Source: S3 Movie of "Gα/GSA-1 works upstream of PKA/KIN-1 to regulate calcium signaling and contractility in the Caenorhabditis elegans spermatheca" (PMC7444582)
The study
The authors deplete or activate G-protein and protein kinase A components in C. elegans hermaphrodites and film ovulations. The spermatheca is a contractile tube with a distal neck (oocyte entry side), a central bag and a spermatheca-uterine (sp-ut) valve.

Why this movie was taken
It is the example for kin-1(RNAi), depletion of the PKA catalytic subunit, in an otherwise wild-type, immobilised young adult. The spermatheca expresses the calcium sensor GCaMP3 (brighter when calcium rises). Single panel, wide-field fluorescence, 60x objective, shown in false colour running from dark blue (low) through purple, red and yellow to white (high); the colour scale is inferred from the frames. Acquisition was 1 frame per second; distinct images here appear about 4 s apart. The printed clock runs from 0 to 1668 s. Scale bar 10 µm. Methods say movies were oriented with the sp-ut valve on the right, but the caption has the oocyte entering from the right, so orientation is uncertain.

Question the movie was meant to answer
With KIN-1 depleted, where and when does calcium change in the spermatheca during an ovulation, and how does the oocyte or embryo move?

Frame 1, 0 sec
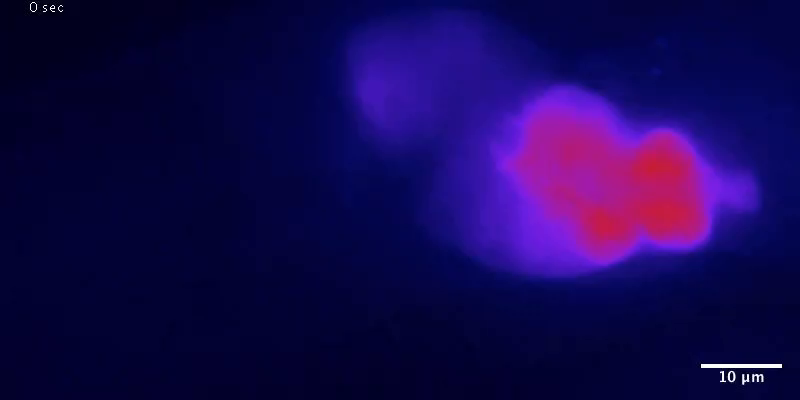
The spermatheca is a tube of contractile myoepithelial cells that stores sperm, receives each oocyte through its distal neck, holds it in the bag during fertilization, and expels the embryo through the sp-ut valve into the uterus. In wild type, oocyte entry stretches the cells and triggers PLC-1/IP3-dependent calcium release; calcium pulses, together with Rho signalling, drive actomyosin contraction, while the neck, bag and valve must act in sequence. GSA-1 (Gαs) raises cAMP, which releases the catalytic subunit KIN-1 from its regulatory partner. Depleting KIN-1 therefore tests whether PKA sets when and where calcium rises, and whether transit depends on it.

At the start the spermatheca appears unoccupied: its most strongly fluorescent part is a compact, lobed mass roughly 25 µm long, with no smooth, egg-shaped cavity distending it. GCaMP3 signal is moderate, strongest in a few lobes. Because the empty tissue is folded and wide-field light sums through its thickness, this probably reflects stacked cells as much as elevated calcium; one frame cannot separate them. A small knob at one end may be a neck or valve, and the dimmer lobes at the other probably are out-of-focus spermathecal tissue. Which end receives the oocyte remains unsettled.

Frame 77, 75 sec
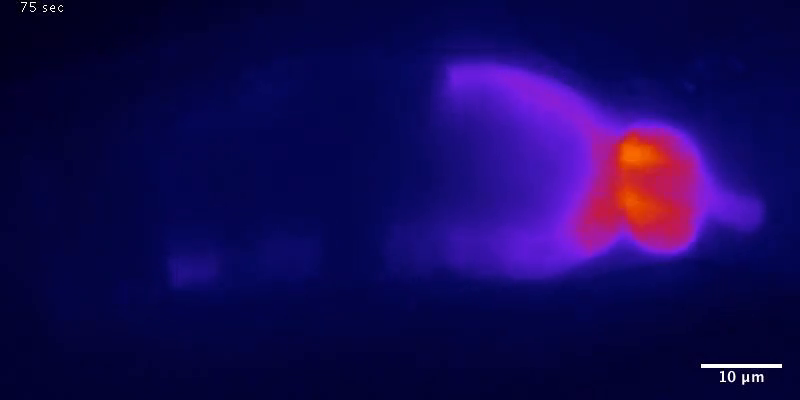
The spermatheca is now taking in an oocyte. The unlabelled oocyte shows only as a dark, rounded space about 25 µm across, and the distal tissue is stretched around it into a cup with its open side facing away from the knob. The oocyte is therefore entering opposite the knob, which places the sp-ut valve at the knob end; this fits the Methods orientation rather than the caption, and the paper's wild-type movie runs the same way.

Over the first minute the dim distal lobe crept outward and thinned, while the folded bag barely changed. The bag then unfolded, mainly between 60 and 75 s. In wild type, sheath contractions push the oocyte in and pull the open spermatheca over it (PMC7340503), and probably do so here. The dim lobe, earlier called out-of-focus tissue, was probably the distal neck.

Calcium begins to rise at 75 s in a compact two-lobed body beside the knob. This body is probably the sp-ut valve, with the knob its uterine-side extension. Its GCaMP3 had been flat through 72 s while the bag unfolded beside it, so the rise probably marks the start of calcium release rather than bunched tissue. KIN-1 depletion has not blocked entry.

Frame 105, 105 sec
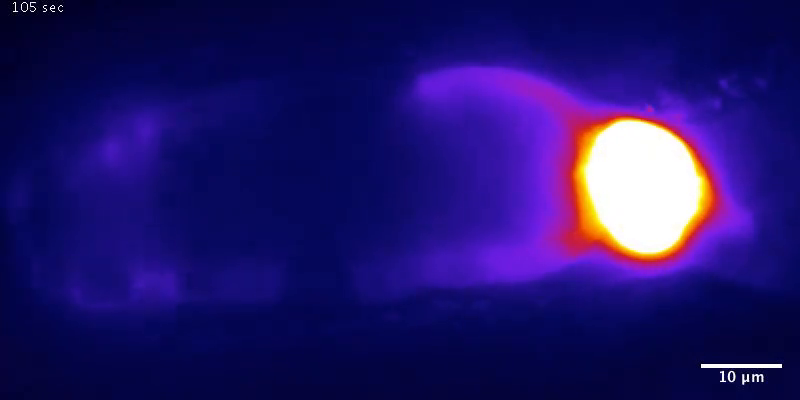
The sp-ut valve has released a strong burst of calcium. Within 6 s of 75 s, GCaMP3 in the two-lobed body next to the knob reaches saturation with little change in tissue shape, so bunching cannot explain the rise. Saturation then persists through 105 s, hiding any further rises or small dips.

In the paper's wild-type movie the valve also fires as the oocyte enters, but that pulse peaks within about 10 s and falls almost to baseline within 40 s. KIN-1 depletion has not prevented the trigger. The key question is whether the signal shuts off, since PKA might normally help end it; after about 25 s at saturation there is no visible decline.

The bag remains dim around the oocyte, with no visible wave spreading from the valve; the adjacent glow is probably scattered light. Meanwhile the dim distal tissue creeps outward, and by 105 s a faint outline curves around the far end, probably distal bag or neck pulled over the oocyte's trailing end.

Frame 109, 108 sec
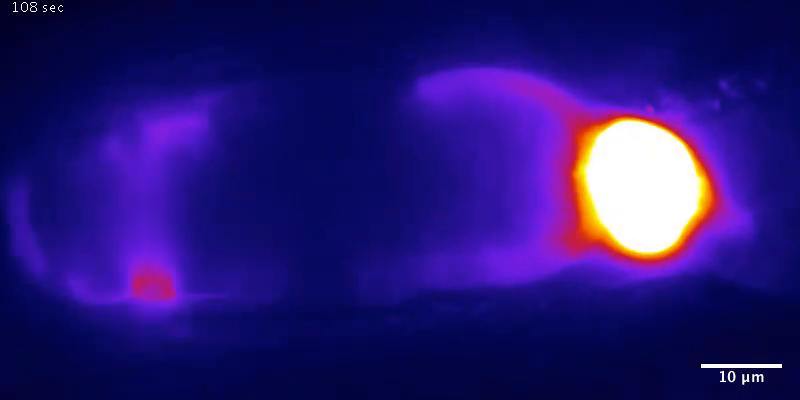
Cells at the distal end of the spermatheca have now raised their calcium, making a second active site at the opposite pole from the valve. Within about 3 s GCaMP3 brightens in a band crossing the oocyte's trailing half, strongest where it meets the two walls, as expected of a ring of circumferential cells seen edge-on. One wall spot leads, so these cells are not equally active. The tissue outline hardly shifts and the rest of the organ holds steady, so bunching is an unlikely cause.

The bag between the two poles stays dim, so no visible wave links them; stretch or neck closure probably triggered this release locally. An arc lighting up beyond the band supports distal tissue covering the oocyte's trailing end, though closure is not yet clear. In wild type, distal constriction helps enclose the oocyte. KIN-1 depletion has therefore not abolished calcium release here, but whether it lasts or spreads into the bag remains open. The valve stays saturated.

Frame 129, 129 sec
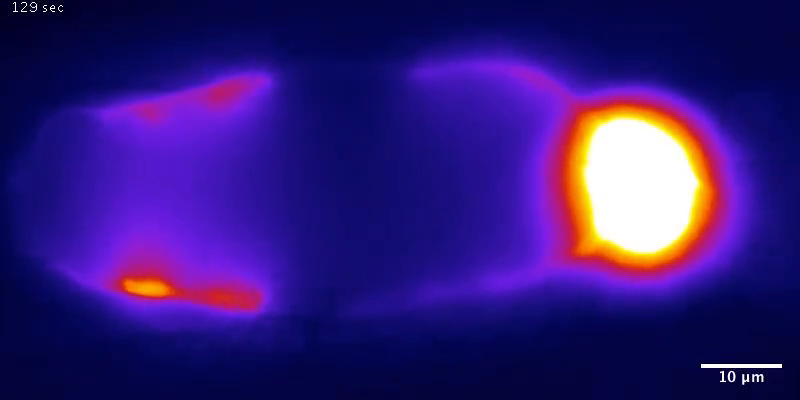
The distal cells are keeping their calcium high, and activity is extending toward the middle of the bag. On both walls GCaMP3 stays bright at the first site, while a second patch closer to mid-bag strengthens, most clearly between 126 and 129 s. These patches probably mark neighbouring cells. Recruitment could reflect IP3 or calcium passing through gap junctions, or each cell reaching its own stretch threshold. The mid-bag remains dim, so this local spread has not joined the two poles.

From 117 s the distal walls draw in by perhaps 1-2 µm, tapering around the oocyte's trailing end, as expected if calcium-driven actomyosin is beginning to constrict there. A faint outline now rounds that end, suggesting enclosure. The arc I took as lighting up at 108 s faded by 114 s, so it was not sustained activation.

The valve stays saturated; its broader halo appears in one step with an image-wide sharpening, so it cannot establish a further rise.

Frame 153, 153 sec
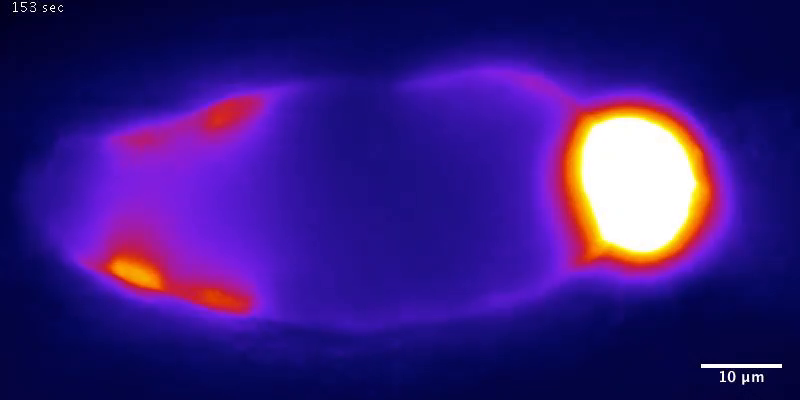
The distal spermatheca is now clearly constricting around the oocyte's trailing end, which strengthens the link between its sustained calcium and contraction. The bright distal walls draw together fairly steadily, narrowing the gap between the patches nearest the neck from about 22 to 17 µm. The patches closer to mid-bag converge less, from about 26 to 23 µm, so the tube tapers toward the neck, as expected if actomyosin there is shortening around the circumference.

Those same cells stay active with no clear drop in GCaMP3. The mid-bag-side patch opposite the brightest one gains most by 132 s, then largely holds. Later brightening between the walls may partly reflect thicker, converging tissue in wide-field.

The mid-bag has begun to flicker weakly: GCaMP3 rises slightly on both walls at 132 s, and a small patch on one wall is clearest at about 138-141 s before dimming. Individual bag cells can therefore release a little calcium while the rest stay quiet. The bag walls also shift sideways, one moving in and the other bulging out by 1-2 µm, so the oocyte is probably being pushed or deformed by distal squeezing. No exit is visible past the still-saturated valve. KIN-1 depletion thus spares distal contraction, though not necessarily its normal timing or strength.

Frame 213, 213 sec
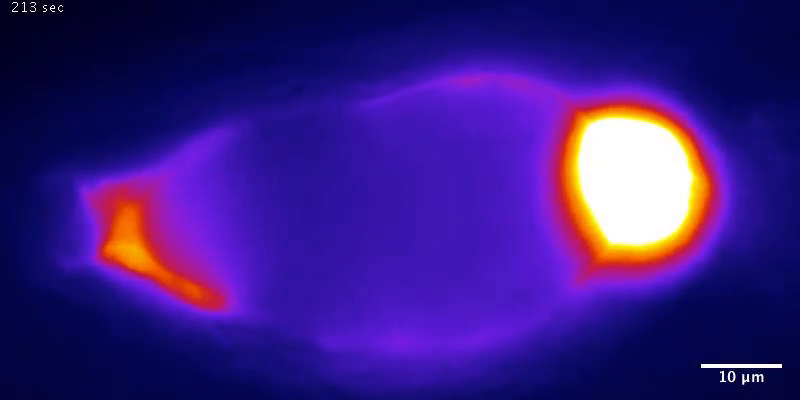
The distal spermatheca is closing behind the oocyte, and the bag has fired its first clear calcium pulse. The active distal walls draw together steadily, from about 17 to 9 µm by 189 s and somewhat further by 213 s, and GCaMP3 now bridges them, as expected of a ring of constricting cells, though overlapping tissue adds to the signal. The thin flared tissue beyond is probably the distal neck; full closure is not shown.

Distal calcium peaks at about 198 s and is already declining by 213 s while the walls still converge. Its cells no longer act together: the mid-bag-side patch on one wall drops by more than half between 165 and 174 s and only partly recovers, while the opposite wall stays active. KIN-1-depleted cells can therefore lower calcium, unless that cell left focus.

The bag pulse lasts about 20 s. Both mid-bag walls brighten from about 150 s, one peaking near 159 s and the other, in a compact patch, at 162-165 s, and both are dim again by 171 s. A streak beside the valve then fires at 171-174 s. From about 192 s the bag brightens modestly and broadly, probably a low, unsynchronised calcium rise. One wall bulges outward, suggesting the squeezed oocyte is deforming the bag. The valve stays saturated, with no visible exit.

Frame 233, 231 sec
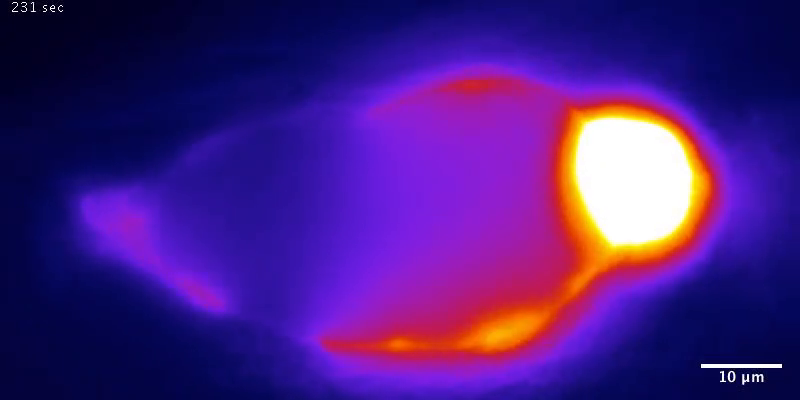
Calcium activity has switched from the distal spermatheca to the valve-side half of the bag. Bag cells along one wall fire first: two neighbouring foci rise by 219 s, the valve-side one strengthens most, and by 231 s a bright streak reaches the valve. The opposite wall follows more weakly from about 228 s. Activity therefore spreads toward the valve and perhaps around the tube, probably through gap-junction coupling or the oocyte's continued stretch. The fairly abrupt mid-bag edge probably marks cell borders, with more distal bag cells staying dim. That dim gap argues against a simple wave from the distal end.

The distal cells meanwhile lose most of their signal, mainly from 222 to 231 s, while the bag rises, so bleaching cannot explain it. Shut-off therefore survives KIN-1 depletion, though RNAi may be incomplete. The distal end remains tapered, suggesting that tension outlasts calcium, perhaps through Rho signalling. The valve stays saturated, and the oocyte has not visibly moved toward exit.

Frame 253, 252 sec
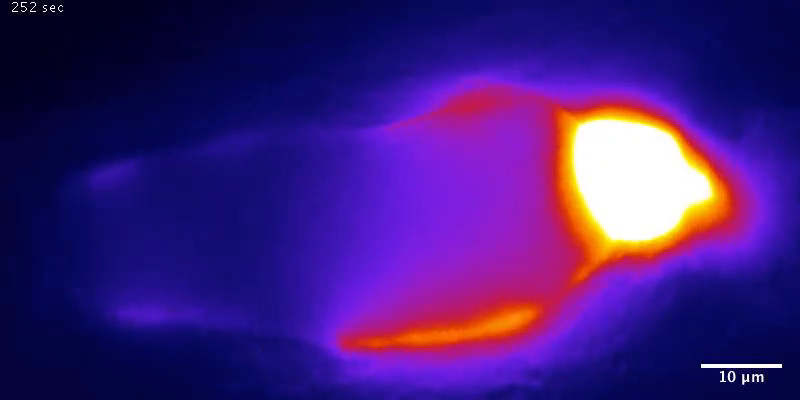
The distal spermatheca has lost its hold on the oocyte and reopened. GCaMP3 there keeps falling through 240 s while the end stays tapered; the knot then thins, parts between 246 and 249 s, and its edges stand about 17 µm apart by 252 s. Calcium fell before the tissue thinned, consistent with myosin relaxing after its calcium drive ended. This revises my last note: tension outlasted calcium only briefly.

The valve-side bag, still high in calcium, draws its walls inward by perhaps 1-3 µm, suggesting contraction. Squeezing against a relaxed distal end would push the unlabelled oocyte back toward the gonad arm; sheath pulling could also widen the neck. Return of the oocyte is therefore probable but not seen. KIN-1 depletion may have upset the normal coordination, in which distal closure should hold while the bag contracts.

The saturated valve narrows and extends a point toward the uterus, probably pushed or reshaped by contraction, but no exit is visible.

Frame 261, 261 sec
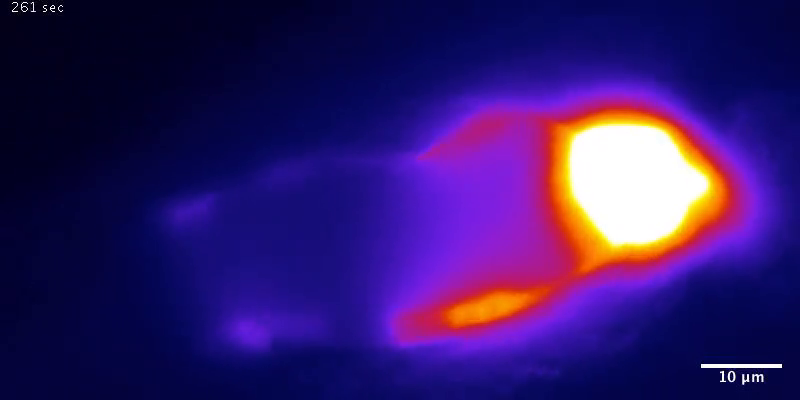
The spermatheca is now shrinking back toward its valve, which probably means it is slipping off the oocyte. Both open distal edges retract by about 10-14 µm in 9 s but stay roughly 15-17 µm apart, so the tube is shortening with its mouth open, not closing again. The valve barely moves, which argues against drift of the whole animal.

The retracting distal cells have low GCaMP3. Their retreat is therefore probably elastic recoil, or a pull from the active bag, rather than a new calcium-driven contraction. The slight brightening at one edge could be tissue bunching. The bag itself shortens: its bright wall streak loses several micrometres from its distal end and thickens, consistent with contraction or release from stretch.

This strengthens the case for return of the oocyte toward the gonad arm, though the unlabelled oocyte is not directly seen leaving. The still-saturated valve rounds slightly and shows no exit, so the bag's squeeze appears to favour the unsealed distal side.

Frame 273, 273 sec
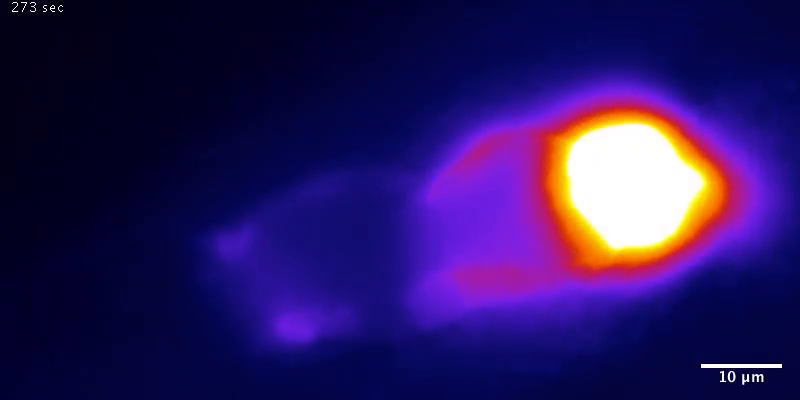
The bag is now ending its calcium pulse while the spermatheca keeps collapsing. On the wall that fired most strongly, GCaMP3 falls first at the mid-bag tip, by 264 s, then steeply in the main streak from 264 to 273 s. The tissue shortens and thickens meanwhile, which should brighten it, so this is probably a real calcium drop as pumps clear calcium from the cytosol. The opposite wall dims less. KIN-1 depletion has therefore spared shut-off in the bag, as in the distal cells; only the valve stays saturated.

The active part of the bag narrows from about 23 to 16 µm, and the distal edges retract another 5-9 µm, slowing as they go, with their gap closing from about 17 to 13 µm. Decelerating shrinkage at falling calcium suggests elastic recoil, perhaps with residual myosin tension. The enclosed space is shrinking in both length and width with no exit past the valve, which further supports return of the oocyte toward the gonad arm.

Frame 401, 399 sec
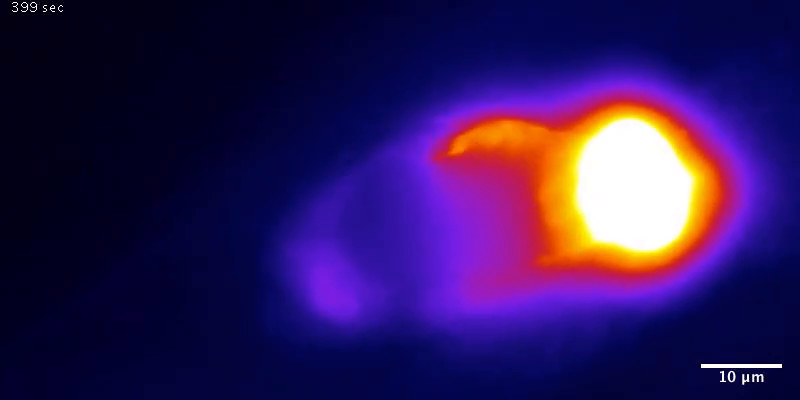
The spermatheca has stopped shrinking, and its bag is building a second calcium rise. The distal end retracts about 5-7 µm more by 315 s, then nearly holds, as elastic recoil would. Its two edges become joined by a dim crescent from 294 s, probably the neck regathering, though an open rim seen obliquely would look similar.

GCaMP3 in the bag keeps falling to about 315 s, then climbs, slowly from about 327 s and more steeply after about 375 s. It nearly doubles along the wall that had dimmed less, spreading weakly across the bag by 399 s. Tissue shape barely changes, so bunching cannot explain it. This ramp, without obvious new stretch, may reflect renewed IP3-driven release. Distal cells brighten only slightly. On the uterine side of the valve, dim tissue flashes for only a few seconds, roughly every 20-30 s, probably uterine cells releasing calcium or moving through focus.

The valve's saturated core loses its uterine-side point and narrows from about 17 to 14 µm, probably because outward pressure eased. No exit is visible. The whole spermatheca is now about the size of a wild-type one that has just emptied, and the rounded dark space in its distal half looks like the dim distal bag of that empty organ. It is much smaller than the oocyte that distended the bag, so the oocyte has probably gone back to the gonad arm, though a fragment could remain.

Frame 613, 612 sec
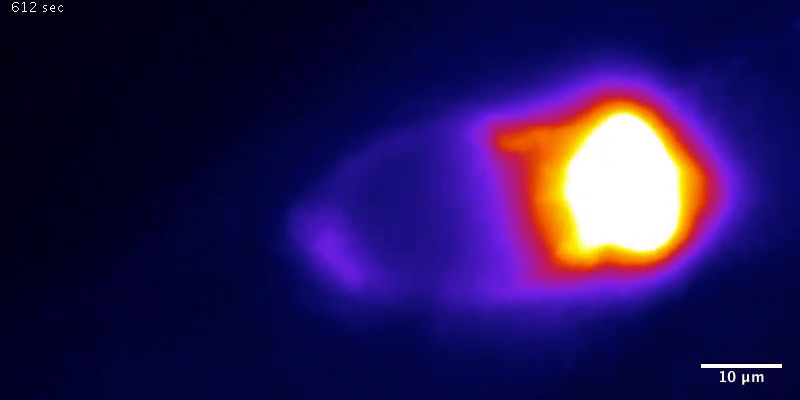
The valve-side bag has fired a second, stronger calcium pulse and is now recovering from it. GCaMP3 saturates along the more active wall by 435 s and merges with the valve's signal, with the widest activity at about 462 s. The opposite wall joins strongly only near the valve; farther out, its weaker rise peaks by about 423 s and is already fading while the active wall stays saturated to about 519 s. The active wall then dims steadily to 612 s, more slowly than the steep fall after the first pulse. Clearance still works with KIN-1 depleted, but the two walls keep different time.

The distal tip of the active wall draws about 5 µm toward the valve, mostly by 507 s, and does not re-extend as calcium falls. This fits contraction followed by lasting tension, or too little load to restretch the cells.

The distal cells show no comparable pulse, and their dim wall now curves smoothly around the dark space, which favours regathered distal tissue over an open rim. The dark space widens as the bright bag edge draws back from it, so its growth need not mean that contents were pushed distally. The bag may be contracting with little or nothing to expel. The valve stays saturated with no exit visible.

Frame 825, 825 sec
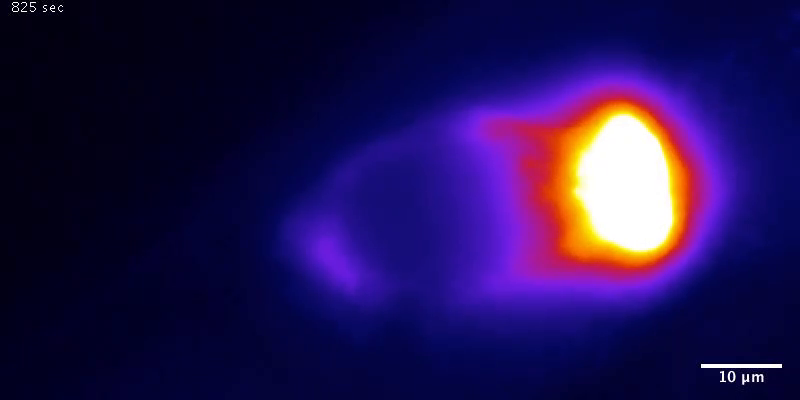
The bag is settling toward rest after its second calcium pulse, and the spermatheca is now nearly motionless. GCaMP3 falls gradually along the active wall and between the bag walls, with no new pulse. A brighter patch beside the valve stands out by 684-719 s, but surrounding tissue is dimming, so this may be a cell that clears its calcium more slowly. Bleaching could contribute to so slow a decline, although the dim distal cells lose little signal.

The saturated valve core narrows from about 14 to 11 µm while keeping its length, and its uterine-side shoulder recedes. Calcium is probably declining at the valve's margins, or less light is spilling from the bag. The core's clipped signal, now more than 700 s old, still hides its true level; the wild-type valve's entry pulse in the same study is over in about 40 s.

The rounded dark space keeps its shape, and nothing moves toward the valve. A wild-type spermatheca that has expelled its embryo rests in a similar form, with a bright valve end and a dim rounded distal bag, so the simplest reading is a mostly empty organ between ovulations. A small retained fragment cannot be excluded, but nothing here shows one.

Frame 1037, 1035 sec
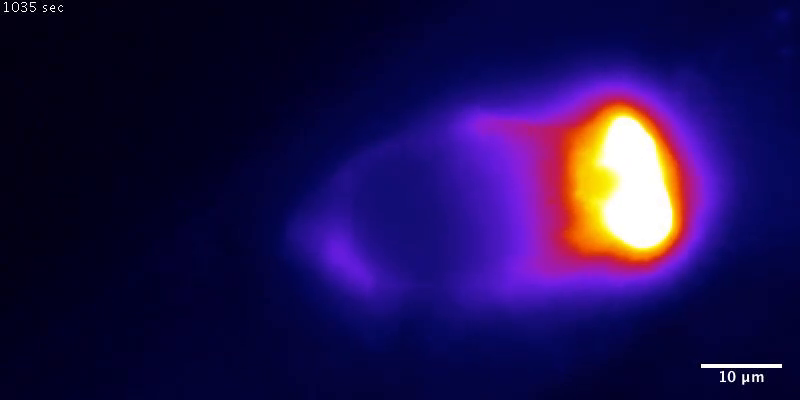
The valve is now probably beginning to lose its long-held calcium signal. Its saturated core retreats from the bag-facing side, narrowing from about 11 to 8 µm while the uterine-side edge stays put. From about 894 s an unsaturated notch opens midway along that side and deepens steadily to 1035 s. The sp-ut valve is a donut-shaped syncytium (PMC6473838), so the notch may mark where it is thinnest, near its lumen, rather than a separate inactive cell. Slow calcium clearance is plausible, but photobleaching or less spillover from the dimming bag could contribute.

KIN-1 depletion therefore appears to prolong valve signalling without fixing it on. In the paper's wild-type movie the valve's entry pulse is nearly gone within about 40 s, whereas in its gsa-1(RNAi) movie the valve also stays saturated for many minutes. The same defect after loss of Gαs or of PKA supports a cAMP pathway that normally helps end the valve's signal, though each is a single example.

The bag fades slightly further without a new pulse. The distal wall creeps about 2 µm toward the valve, as slow recoil or residual tension would produce, and the dark space persists. The valve's falling signal has not been accompanied by visible opening or exit.

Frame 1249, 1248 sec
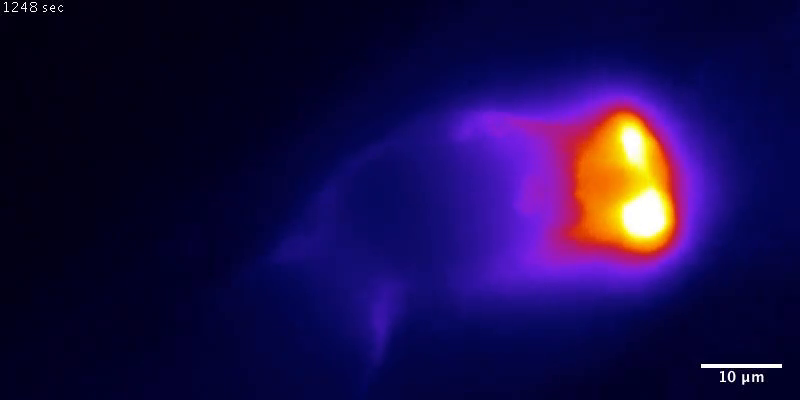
The distal spermatheca has reopened, about 16 minutes after it first let go. The crescent of distal tissue closing off the bag stays nearly unchanged to 1212 s, begins to swing outward by about 1224-1233 s, and by 1248 s has parted into two thin edges roughly 15-20 µm apart, which flare outward and leave the dark space open toward the gonad arm. GCaMP3 stays low in both edges, so they are probably being pulled apart or pushed open rather than contracting. Sheath contractions dilating the neck for a new or returned oocyte would explain this best: reopening comes about 20 minutes after the first entry, and ovulation normally repeats about every 20 minutes (PMC6473838). No oocyte outline is visible yet. The split supports the earlier view that this crescent was regathered neck tissue.

The valve's signal keeps falling slowly, and its saturated core thins and separates into two foci by 1248 s. This fits a toroidal valve seen from the side, thickest at two flanks, though bleaching may contribute. The wild-type valve end shows the same two foci in an emptied spermatheca. The bag dims without a pulse, and no exit is visible.

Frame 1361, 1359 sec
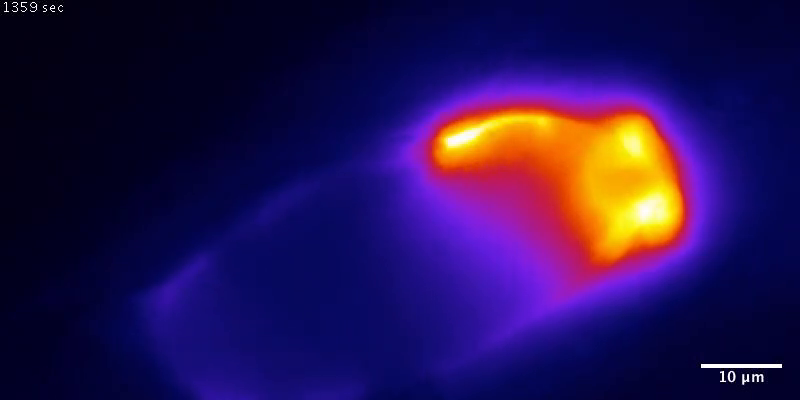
The spermatheca has taken in a large, oocyte-sized object again, and the bag is firing a third calcium pulse. Between 1248 and 1284 s the parted distal edges slide outward by some 20 µm or more and the walls thin around a dark space, as expected if the sheath pulls dilated tissue over an oocyte. Its timing fits the next ovulation, but a returning oocyte and a new one look alike. By about 1299-1359 s the far edge draws back slightly and curves across the trailing end, suggesting enclosure.

Calcium follows the stretch with a delay. One bag wall brightens gently to 1323 s, then steeply, saturating at its mid-bag end by 1359 s, while the opposite wall and distal cells stay dim. Stretch probably triggers this release, but distal cells do not respond as at the first entry.

The valve loses saturation by 1266 s, just as the bag is stretched, then brightens after 1323 s. Its signal was therefore not permanently fixed or bleached out, though bag glow contributes. Unlike at the first entry, the valve does not fire abruptly: its rise is gradual and comes about a minute after stretch begins.

